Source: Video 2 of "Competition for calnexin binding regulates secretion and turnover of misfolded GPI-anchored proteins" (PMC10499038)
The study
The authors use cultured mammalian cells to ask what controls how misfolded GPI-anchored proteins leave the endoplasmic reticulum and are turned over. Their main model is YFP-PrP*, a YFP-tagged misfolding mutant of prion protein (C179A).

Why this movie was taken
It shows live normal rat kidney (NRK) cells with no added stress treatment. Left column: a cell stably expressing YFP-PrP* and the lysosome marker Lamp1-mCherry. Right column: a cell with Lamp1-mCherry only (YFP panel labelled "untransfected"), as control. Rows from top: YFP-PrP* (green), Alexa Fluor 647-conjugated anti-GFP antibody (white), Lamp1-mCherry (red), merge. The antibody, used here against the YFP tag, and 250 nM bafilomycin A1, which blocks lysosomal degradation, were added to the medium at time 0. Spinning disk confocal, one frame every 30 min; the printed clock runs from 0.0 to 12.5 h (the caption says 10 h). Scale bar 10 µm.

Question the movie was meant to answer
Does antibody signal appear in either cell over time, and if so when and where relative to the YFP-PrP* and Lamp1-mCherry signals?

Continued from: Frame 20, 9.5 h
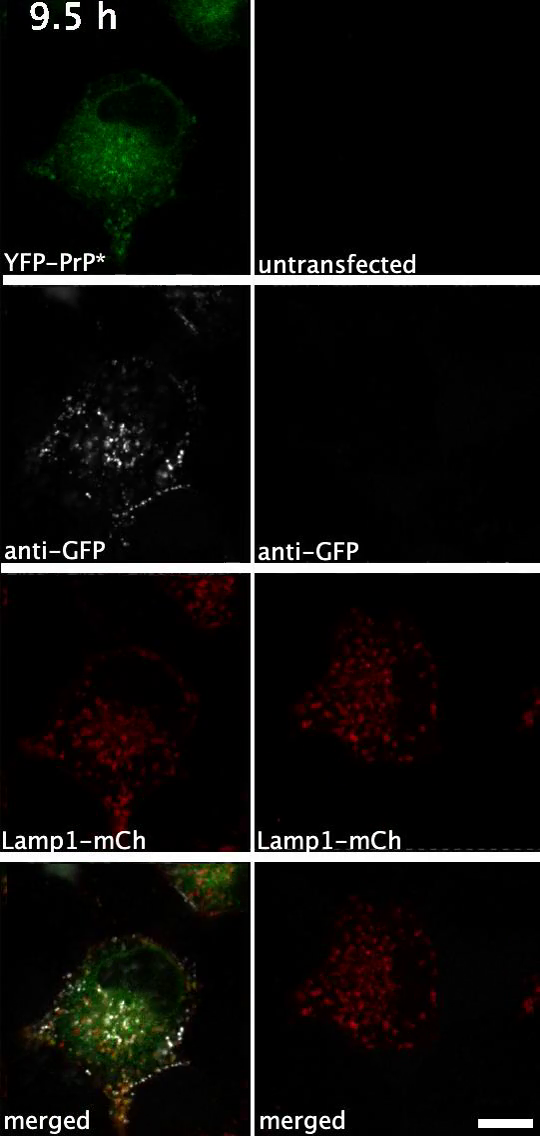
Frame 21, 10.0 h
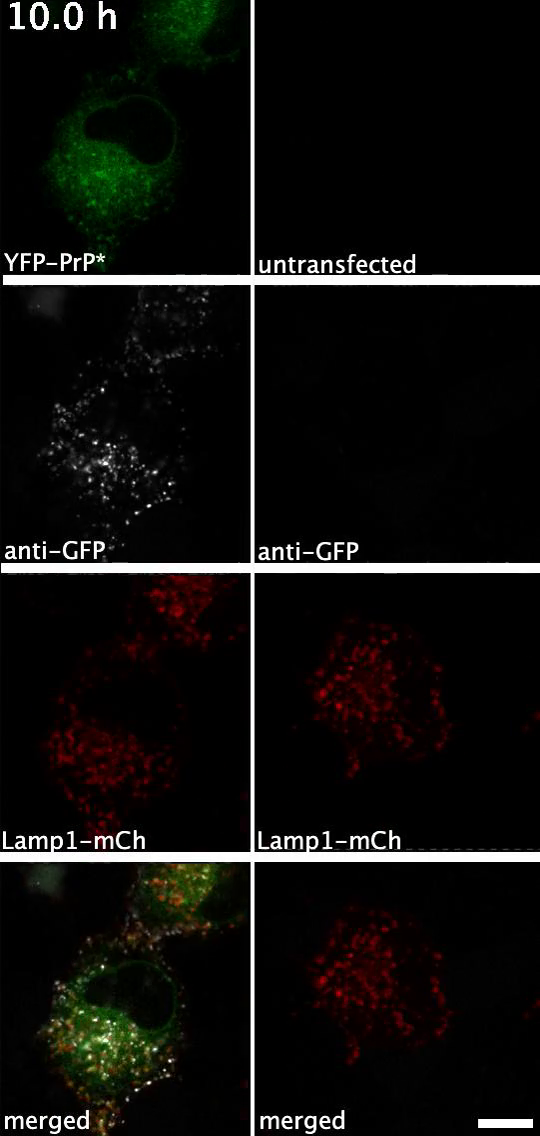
Captured YFP-PrP* keeps its central pool while the edge pool rearranges again. The antibody puncta stay clustered beside the indented nucleus as the cell becomes more compact, so this pool follows the lysosome-rich cytoplasm rather than the cell outline, as expected of internal endosomes or lysosomes. Along the margin, the bright clumps and beaded line loosen into separate dots as the tail broadens, which supports membrane bunching as a major cause of their 9.5 h brightness. Endocytosis could also remove some.

More of the neighbour, including part of its nucleus, enters the field, and it meets the main cell. Antibody dots its edge and some of its interior, while mixed YFP-PrP*, Lamp1-mCherry and antibody puncta gather where the cells meet. Some there, and at the main cell's side, seem to overlap Lamp1-mCherry, modestly strengthening the case for lysosomal delivery, although crowding could mimic it.

The nuclear envelope is sharply labelled, so ER protein persists. The Lamp1-only cell remains antibody-free.

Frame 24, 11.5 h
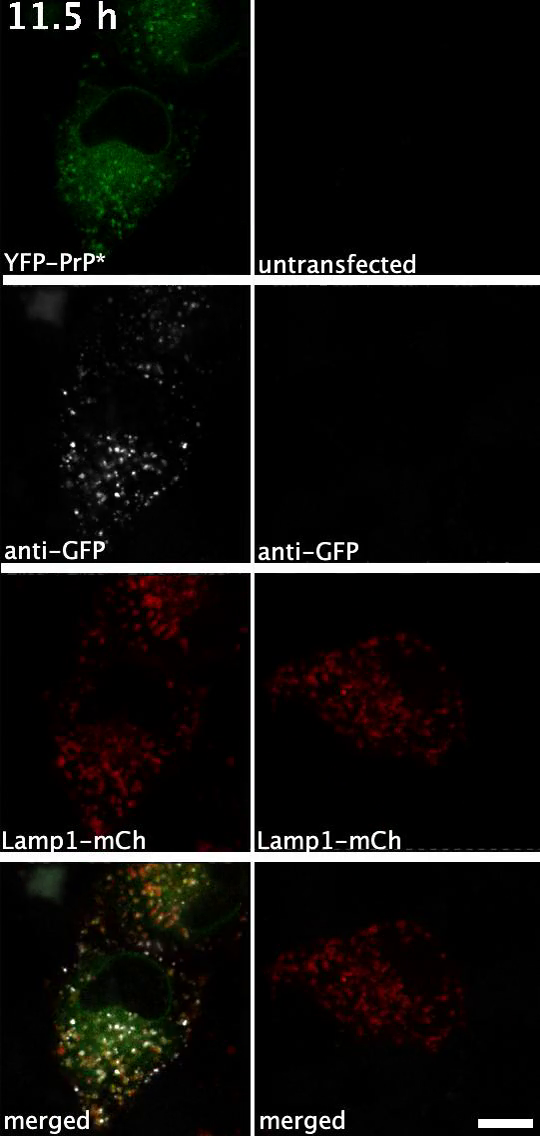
Captured YFP-PrP* is increasingly held in lysosomes beside the nucleus. Bright antibody puncta stay about as numerous there, while the share of the main cell's antibody in this dense zone rises from about two fifths at 10.0 h to just over half at 11.5 h. Nearly half of the antibody-positive area now lies on Lamp1-mCherry, against about a fifth expected from crowding, as expected if endosomes fuse with lysosomes. The beaded antibody line along the lower margin persists to 11.0 h, then thins to separate dots by 11.5 h. Endocytosis or further membrane reshaping could explain that loss.

YFP-PrP* itself becomes coarsely punctate through this cytoplasm, and about half of the Lamp1-mCherry puncta now contain it, many also with antibody, though crowding still limits certainty for single puncta. In the neighbour, many Lamp1-mCherry structures contain YFP-PrP* with little antibody, so that pool may have escaped capture, lost its antibody or bypassed the surface. Bafilomycin probably lets such cargo build up undegraded and keeps YFP bright.

The nuclear envelope remains labelled, so ER protein persists as a possible source for continued export. The Lamp1-only cell tapers at one end and redistributes its lysosomes, yet stays antibody-free.

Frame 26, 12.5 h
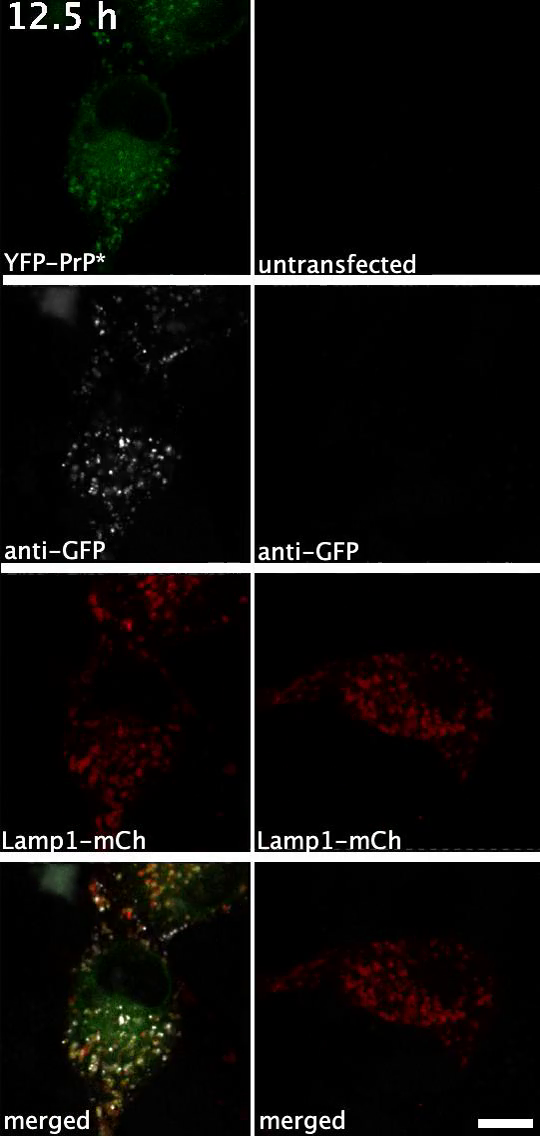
Captured YFP-PrP* keeps its pool in the lysosome-rich cytoplasm as the main cell narrows and draws out a tail. Bright antibody puncta persist beside the nucleus through 12.5 h, and many mixed puncta there and in the tail contain YFP-PrP* with Lamp1-mCherry. About half of the main cell's antibody-positive area lies on Lamp1-mCherry, and a similar share on YFP-PrP* puncta, well above the fifth or less expected from crowding. This supports endocytosis and substantial though incomplete lysosomal delivery, with bafilomycin probably preserving the cargo; antibody puncta lacking obvious Lamp1-mCherry leave room for endosomes and surface protein.

Some captured protein remains peripheral: a beaded antibody line sharpens along the neighbour's edge near the contact by 12.0 h and stays, with little Lamp1-mCherry. It probably marks surface membrane gathered as the cells shift, although fresh export could feed it.

The nuclear envelope and ER remain labelled though dim, so escape in unstressed cells appears slow and partial here. The Lamp1-only cell also extends processes carrying lysosomes, yet stays antibody-free to the end, so nonspecific uptake cannot readily explain the capture.

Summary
Most YFP-PrP* starts in the ER and nuclear envelope. A small fraction reaches the surface, where medium antibody can bind the exposed YFP. Antibody is barely detectable at 0.0 h, dots the cell margins by 0.5–1.0 h, and its total climbs almost threefold between 2.0 and 6.0 h before levelling off. The early signal is mostly peripheral, and membrane folding and retraction repeatedly reshape it. From about 3.5 h dim antibody follows the lysosome-rich cytoplasm beside the nucleus. It becomes a lasting cluster by 6.5–8.5 h and a bright pool by 9.5 h, as expected if endocytosis carries captured protein inward. From about 6.0 h YFP-PrP* puncta overlap Lamp1-mCherry more than crowding would give; by 11.5–12.5 h about half of the Lamp1-mCherry puncta area contains YFP-PrP*, and about half of the antibody-positive area in the main cell lies on Lamp1-mCherry. Bafilomycin probably preserves this cargo. Nuclear-envelope YFP-PrP* falls to roughly half its early brightness but persists, so export appears slow and incomplete, although synthesis, bleaching and cell reshaping prevent a measured rate. In the paper's deoxynojirimycin movie, by contrast, YFP-PrP* fills a compact juxtanuclear pool within 40–70 min and the nuclear-envelope rim is faint by about 2.5 h; no such wave appears here. The Lamp1-only cell stays antibody-free throughout.

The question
Antibody appears only in YFP-PrP*-expressing cells. The movie answers that part clearly: a trace is present at 0.0 h, distinct puncta from 0.5 h, and they are obvious at 2.5 h, while the control is blank through 12.5 h. Location is answered in part. At 2.5 h antibody is peripheral, separate from most ER YFP-PrP* and faint over the juxtanuclear lysosomes. At 5.5 h it occupies that region without overlapping Lamp1-mCherry beyond chance; at 9.5 h overlap exceeds chance modestly, and at 12.5 h about half lies on Lamp1-mCherry against a fifth by chance. The sustained rise to 6.0 h is more than the first trace would suggest and favours continued arrival at the surface, though slow antibody binding and focus contribute. This supports passage over the surface followed by lysosomal delivery in unstressed cells, as inferred in earlier work (PMC4121523, PMC6541436), but single-plane views, limited resolution and few cells leave the extent of delivery unquantified.

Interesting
1. Some YFP-PrP* puncta overlap Lamp1-mCherry with little antibody (periphery from 6.0 h, tail at 9.5 h, neighbour at 11.5 h). They could reflect incomplete capture, antibody loss or a route bypassing the surface; arrival before labelling is less likely to explain most of them, since the overlap grows only after several hours, though bright ER could hide an early pool. In related cells under acute stress at least 85% of GFP-PrP* passes over the surface (PMC6541436). The overlap is fairly certain, the cause unknown. Pulse-labelling new protein under saturating antibody, with endocytosis blocked, would separate these.

2. Lamp1-mCherry structures come to occupy more of the cell in both columns: about one and a half times or more the starting area in the control by 3.0–3.5 h, and over twice in the expressing cell by 9.5 h. The width of individual structures does not change consistently. Bafilomycin may block lysosome turnover or disperse lysosomes independently of YFP-PrP*, though focus and cell shape contribute. Volumetric imaging with and without bafilomycin would test it.

3. Captured protein takes hours to gather centrally and lingers in beaded lines along edges and probable retraction fibres. This may mean slow endocytosis, surface clustering, or antibody crosslinking; continued new capture could also mask faster uptake. Bafilomycin may add to the delay, since it hampers YFP-PrP* efflux through the Golgi under stress (PMC4121523). The delay is fairly clear, its cause uncertain. Brief labelling with monovalent Fab, washout, then surface quenching would measure uptake directly.

